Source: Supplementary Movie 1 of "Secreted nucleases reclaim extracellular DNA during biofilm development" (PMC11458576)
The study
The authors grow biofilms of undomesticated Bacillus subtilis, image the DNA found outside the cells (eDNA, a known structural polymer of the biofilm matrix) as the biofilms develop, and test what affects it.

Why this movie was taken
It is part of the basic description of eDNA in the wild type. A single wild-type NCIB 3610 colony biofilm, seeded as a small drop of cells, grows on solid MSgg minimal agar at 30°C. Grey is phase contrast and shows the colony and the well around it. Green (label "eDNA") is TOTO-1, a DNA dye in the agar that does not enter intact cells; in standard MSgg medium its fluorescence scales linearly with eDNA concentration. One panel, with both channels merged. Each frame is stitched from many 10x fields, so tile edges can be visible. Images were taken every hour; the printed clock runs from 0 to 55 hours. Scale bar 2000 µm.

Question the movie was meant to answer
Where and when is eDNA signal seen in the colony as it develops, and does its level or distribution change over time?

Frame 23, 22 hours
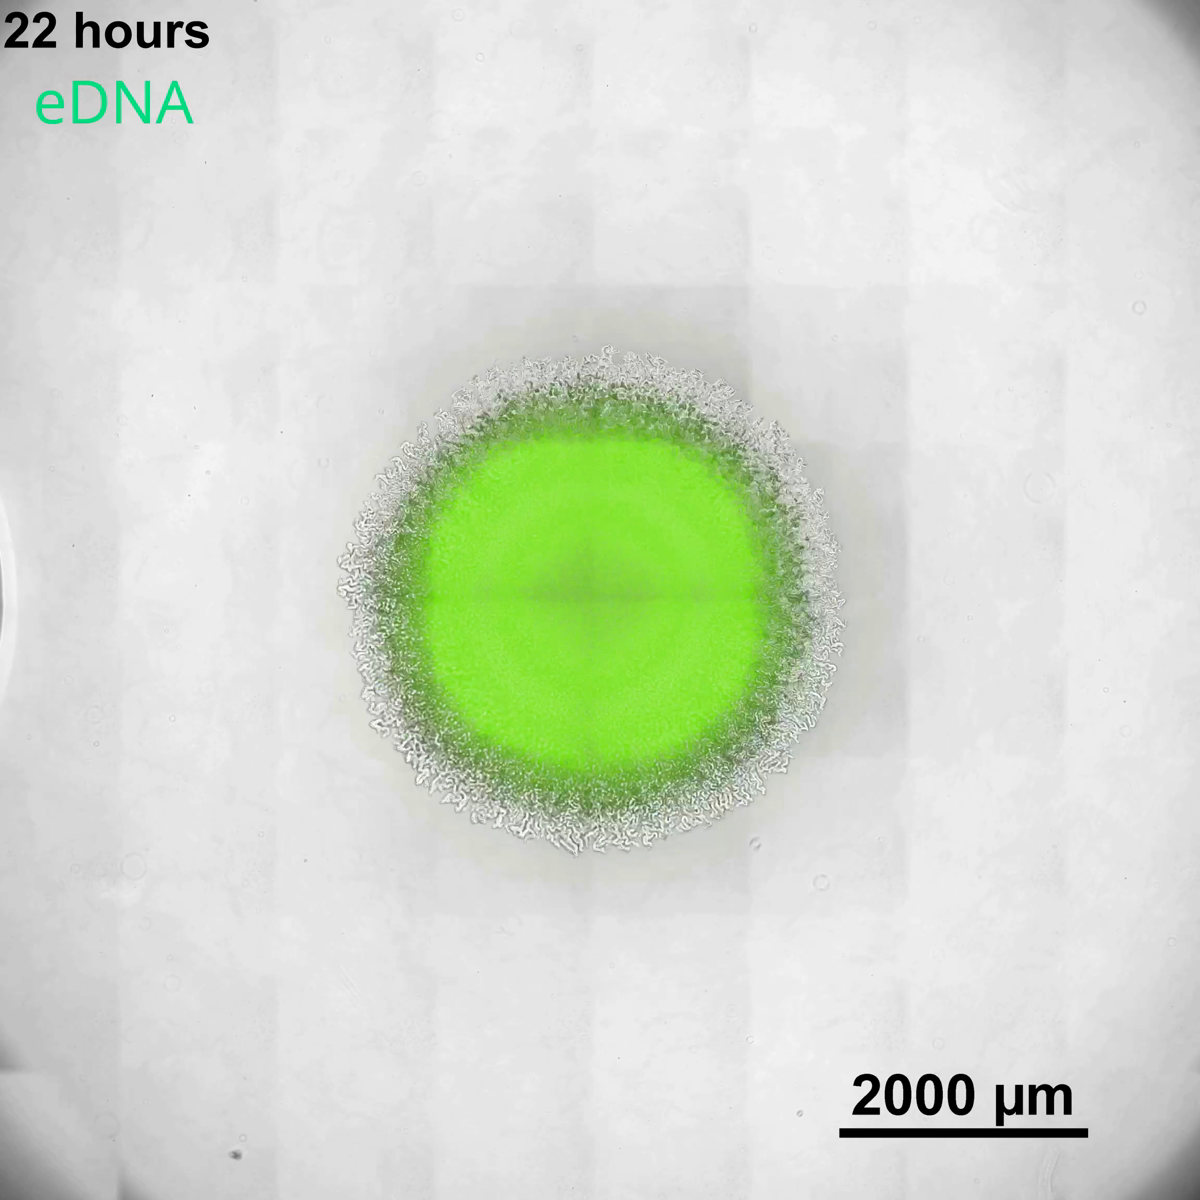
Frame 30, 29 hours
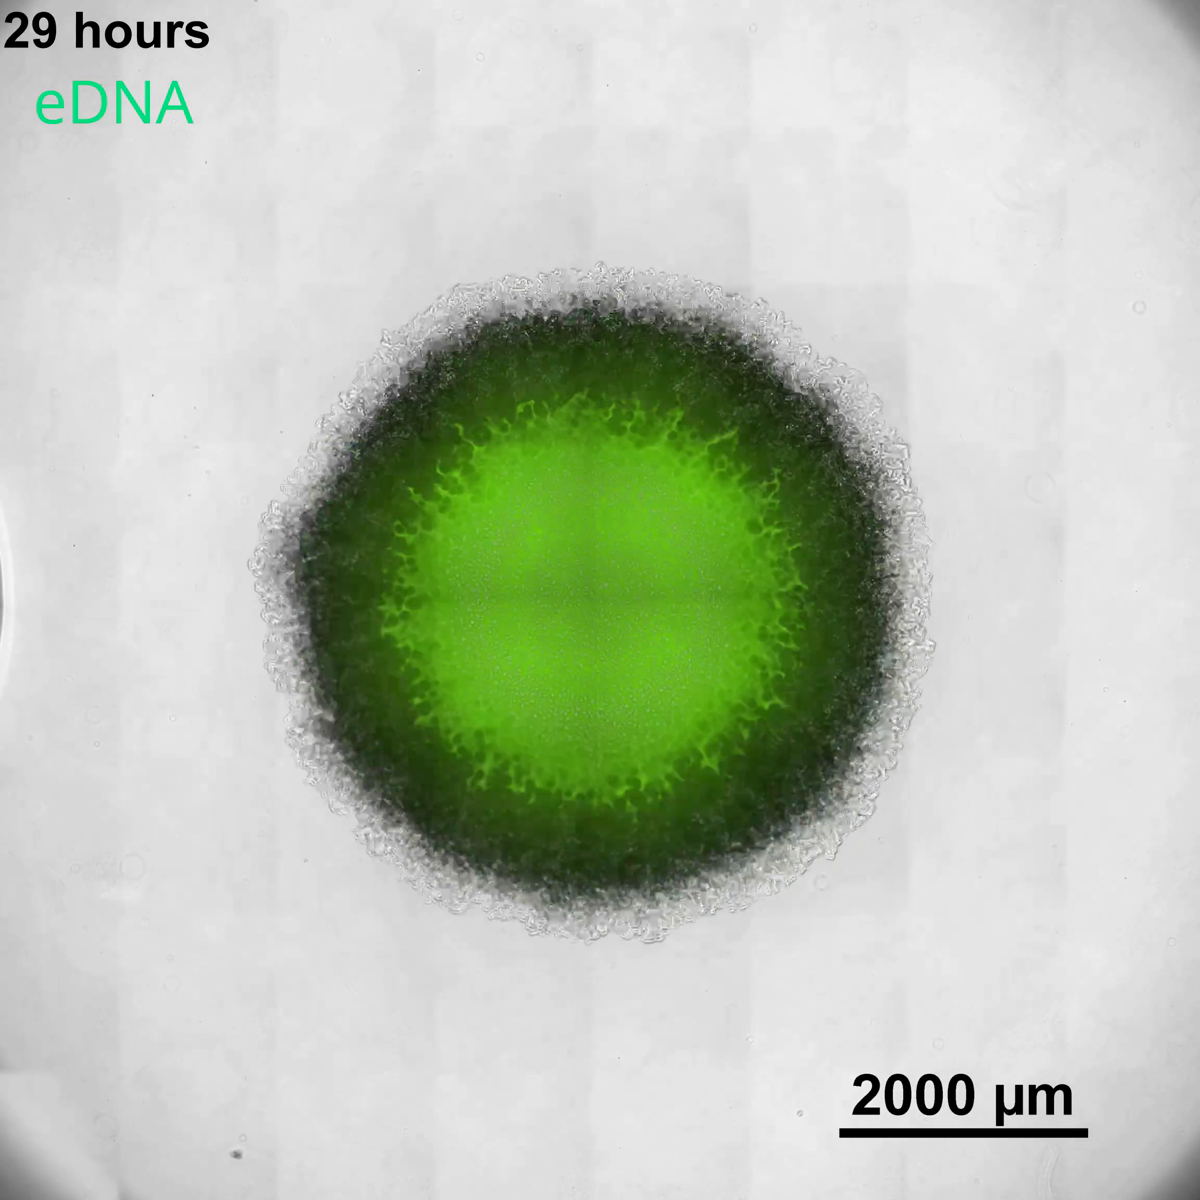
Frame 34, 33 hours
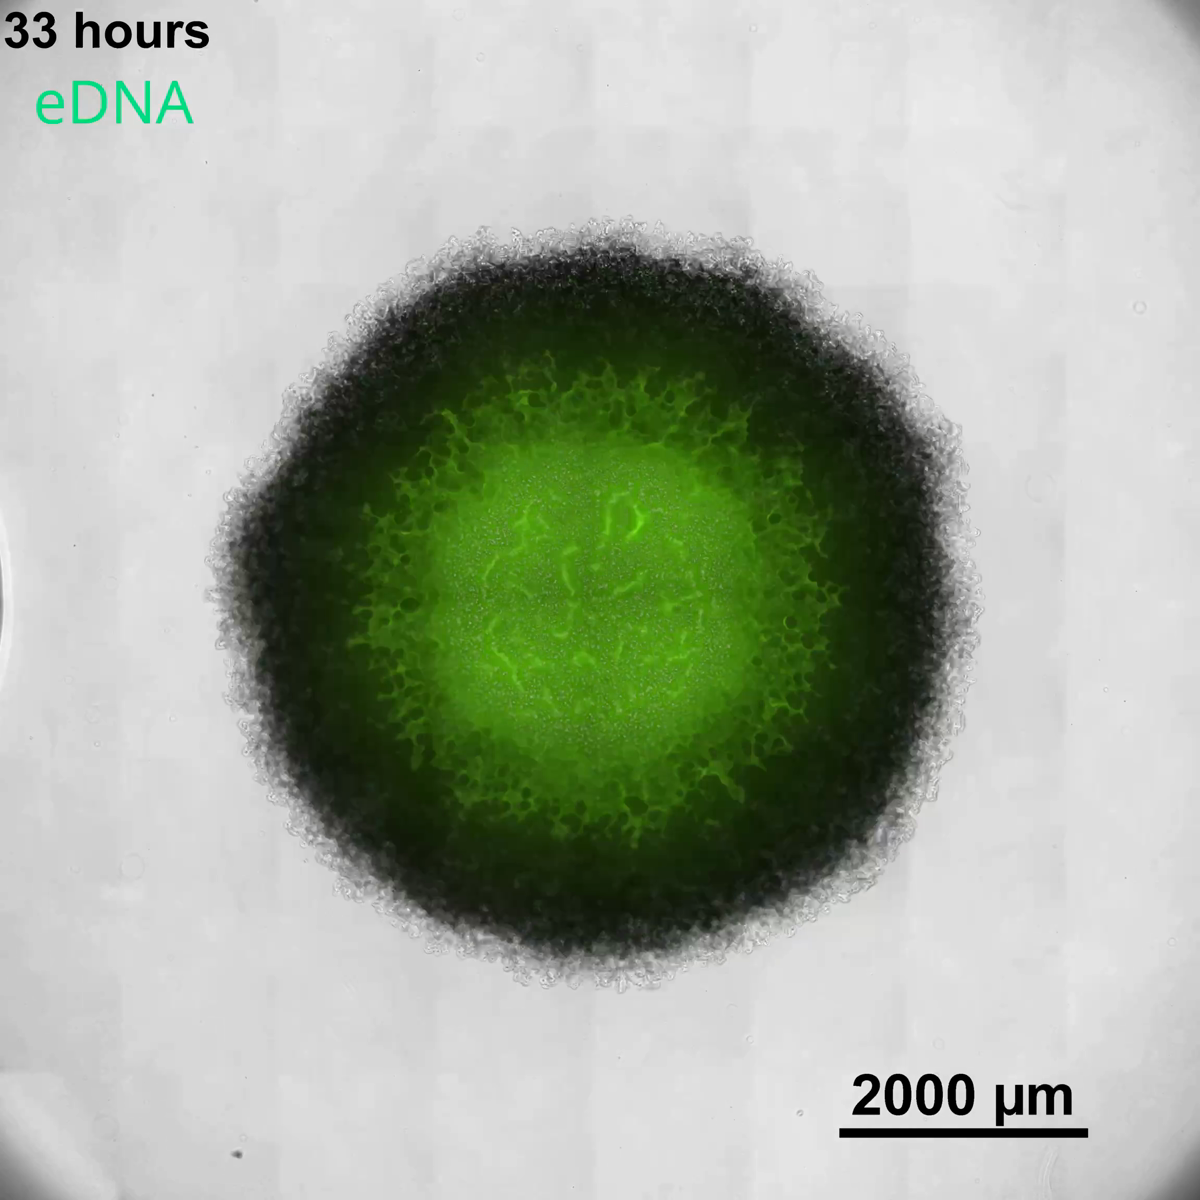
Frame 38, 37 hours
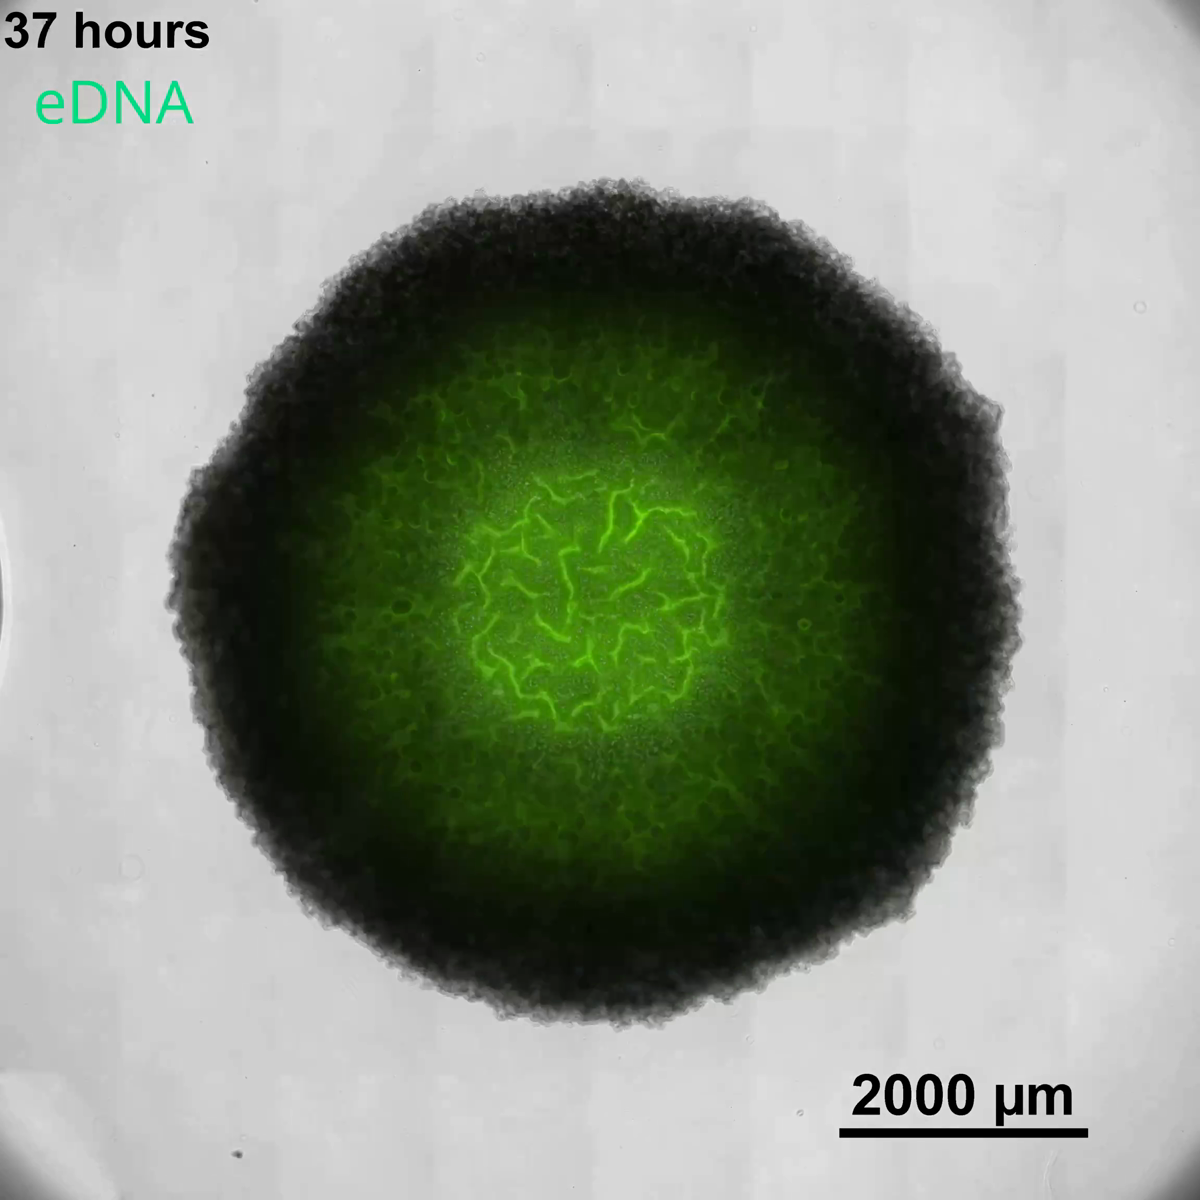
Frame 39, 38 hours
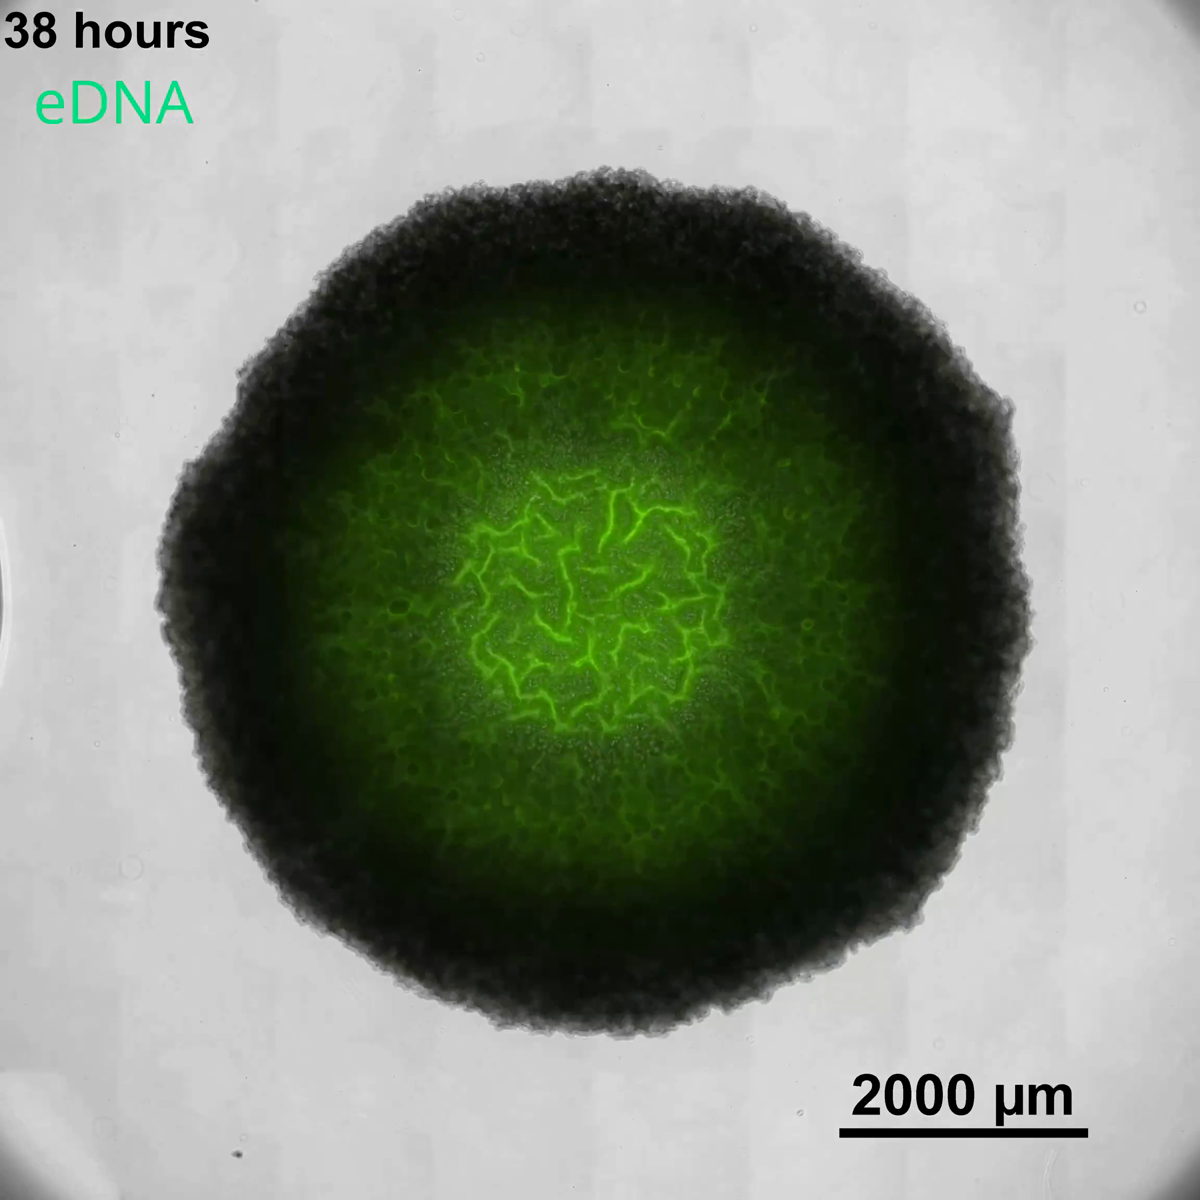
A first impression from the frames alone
The eDNA signal ends its rise together across regions of different age and falls while the colony keeps growing. Frames show: strong signal moves outward until about 26 h, then dims together across the interior to about 31 h while the margin advances steadily. Inference: local age can explain the start but not a shared end, suggesting a colony-wide cue such as nutrients, oxygen, a diffusible signal or nuclease. Opacity and bleaching could contribute.

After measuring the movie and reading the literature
Biofilm DNA signal fades together across the interior
In one growing Bacillus subtilis colony the glow of DNA outside the cells spreads outward over about nine hours, then dims at nearly the same hour across the older interior while the edge keeps growing; the source paper already reports this pulse and links the fall to secreted DNA-cutting enzymes.

A wild-type Bacillus subtilis colony releases DNA into its matrix and later loses much of the signal. The first reader noted that the loss is shared by regions of different age. I measured it in one colony, split into rings and twelve sectors. No second movie exists and no test of cause can be run on this one.

The contrast between start and fall is real here. The signal starts in a ring near the edge of the original drop and spreads, reaching half height at 15.2 h at 0.82 mm and 24.1 h at 1.90 mm. The fall does not follow that order: in 132 of 132 patches inside 2 mm half-fall lies between 27.8 and 29.5 h, a spread of 0.43 h against 3.24 h for the rise. The margin moves from about 2.5 to 3.0 mm meanwhile.

The fall is not colony-wide. In 60 of 60 patches from 2.0 to about 2.75 mm the signal rises through the same hours, peaking near 46 h. It is also partial: integrated signal drops 27% by 31 h, while the mean over the growing colony drops 54%. The paper plots the mean, so part of its long decline may be dilution by new area; that is inference from display values. The centre also rebounds slightly at 31-37 h.

Opacity is the serious rival. Inside 1 mm darkening coincides with the fall, and timing cannot separate them. At 1.5-1.7 mm darkening comes four to five hours earlier, while green still climbs. The strongest evidence is the paper's: colonies lacking YhcR, NucA and NucB do not lose signal yet reach similar area. Its bleaching control covers only 38-51 h, but the mutants argue against bleaching too.

The best explanation is loss of interior DNA by secreted nucleases. A cue shared over 2 mm is inferred, not shown. Phosphate decline, oxygen, a signal and diffusing nuclease all remain open, and the rising rim means a local condition or fresh release must also matter.

The phenomenon is not new. The abstract says eDNA is 'globally degraded in a spatiotemporally coordinated pulse'; Figures 1, 3, S4 and S8 plot it. The nearest other paper opened saw eDNA dip after 24 h in strain SBE1. What I did not find in print is the radial comparison and the exempt rim, seen in one colony; the paper's other 25 could test it.

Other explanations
1. Opacity (about 10% as main cause). For: at r < 1 mm the recovered phase half-darkens at 28.3-28.6 h, coinciding with half-fall at 28.6-28.9 h, so inside 1 mm the movie cannot separate them. Against: at 1.54-1.72 mm half-darkening is at 23.8-23.9 h, half-fall 4-5 h later, with green still rising between; pooled rho 0.09; triple mutant does not fall. Caveat: phase was un-mixed from a merged image, imperfectly (fine-scale correlation with green -0.70).

2. Bleaching (under 5%). Fig. S3 shows no effect of doubled exposure, but in one biofilm, over 38-51 h only, after the main fall, and on an apparently normalised scale. Better evidence: mutants keep rising, and newly lit rings fall at the same hour as old ones.

3. Display rescaling (under 3%). Agar stays near 230 over the fall, and the rim rises while the interior falls. Near-peak saturation could hide small differences in peak time.

4. Outward movement of dye or fragments. Gain at 2.0-2.9 mm over 26-31 h is about 18% of the interior loss (17.7 of 96 units), so a minor part at most. Dye shortage untested; linearity was shown only to about 4 ng/uL in a plate reader (Fig. S1).

5. Purely local age clock (about 5%). Patches rising nine hours apart fall within about 1.7 h.

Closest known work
PMC11458576 (opened, the source): same pulse, same movie, nuclease genetics. Left over: radial timing and the rim that does not fall.

PMC7227074 (opened), the nearest other paper: B. subtilis SBE1, TOTO-1, eDNA substantially reduced after 24 h, up again at 48 h. Same: mid-development dip. Differs: three time points, confocal, other strain, no colony-scale timing or nuclease mutants.

PMC2688759 (opened in passages): S. aureus eDNA as balance of lysis and thermonuclease; nuc mutant has more eDNA. No spatial pulse.

PMC3001887 (abstract only): B. licheniformis NucB disperses biofilms.

PMC11237449 (abstract only): S. aureus Nuc1 degrades biofilm DNA.

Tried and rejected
Rejected as main cause: display rescaling, repeated frames (none identical), darkening as timer outside 1 mm, one-sided or tile effect (same half-fall in 12 of 12 sectors; tile shading is visible but does not shift timing), outward redistribution as the full account. Rejected as stated: a fall across the whole colony (60 of 60 outer patches rise). Not possible: raw TOTO-1, extracted DNA, imaging-frequency control, radial timing in mutants or other colonies. Inside 1 mm opacity could not be separated by timing. A first script failed. Six searches found no other colony-scale eDNA timing study; open papers only.

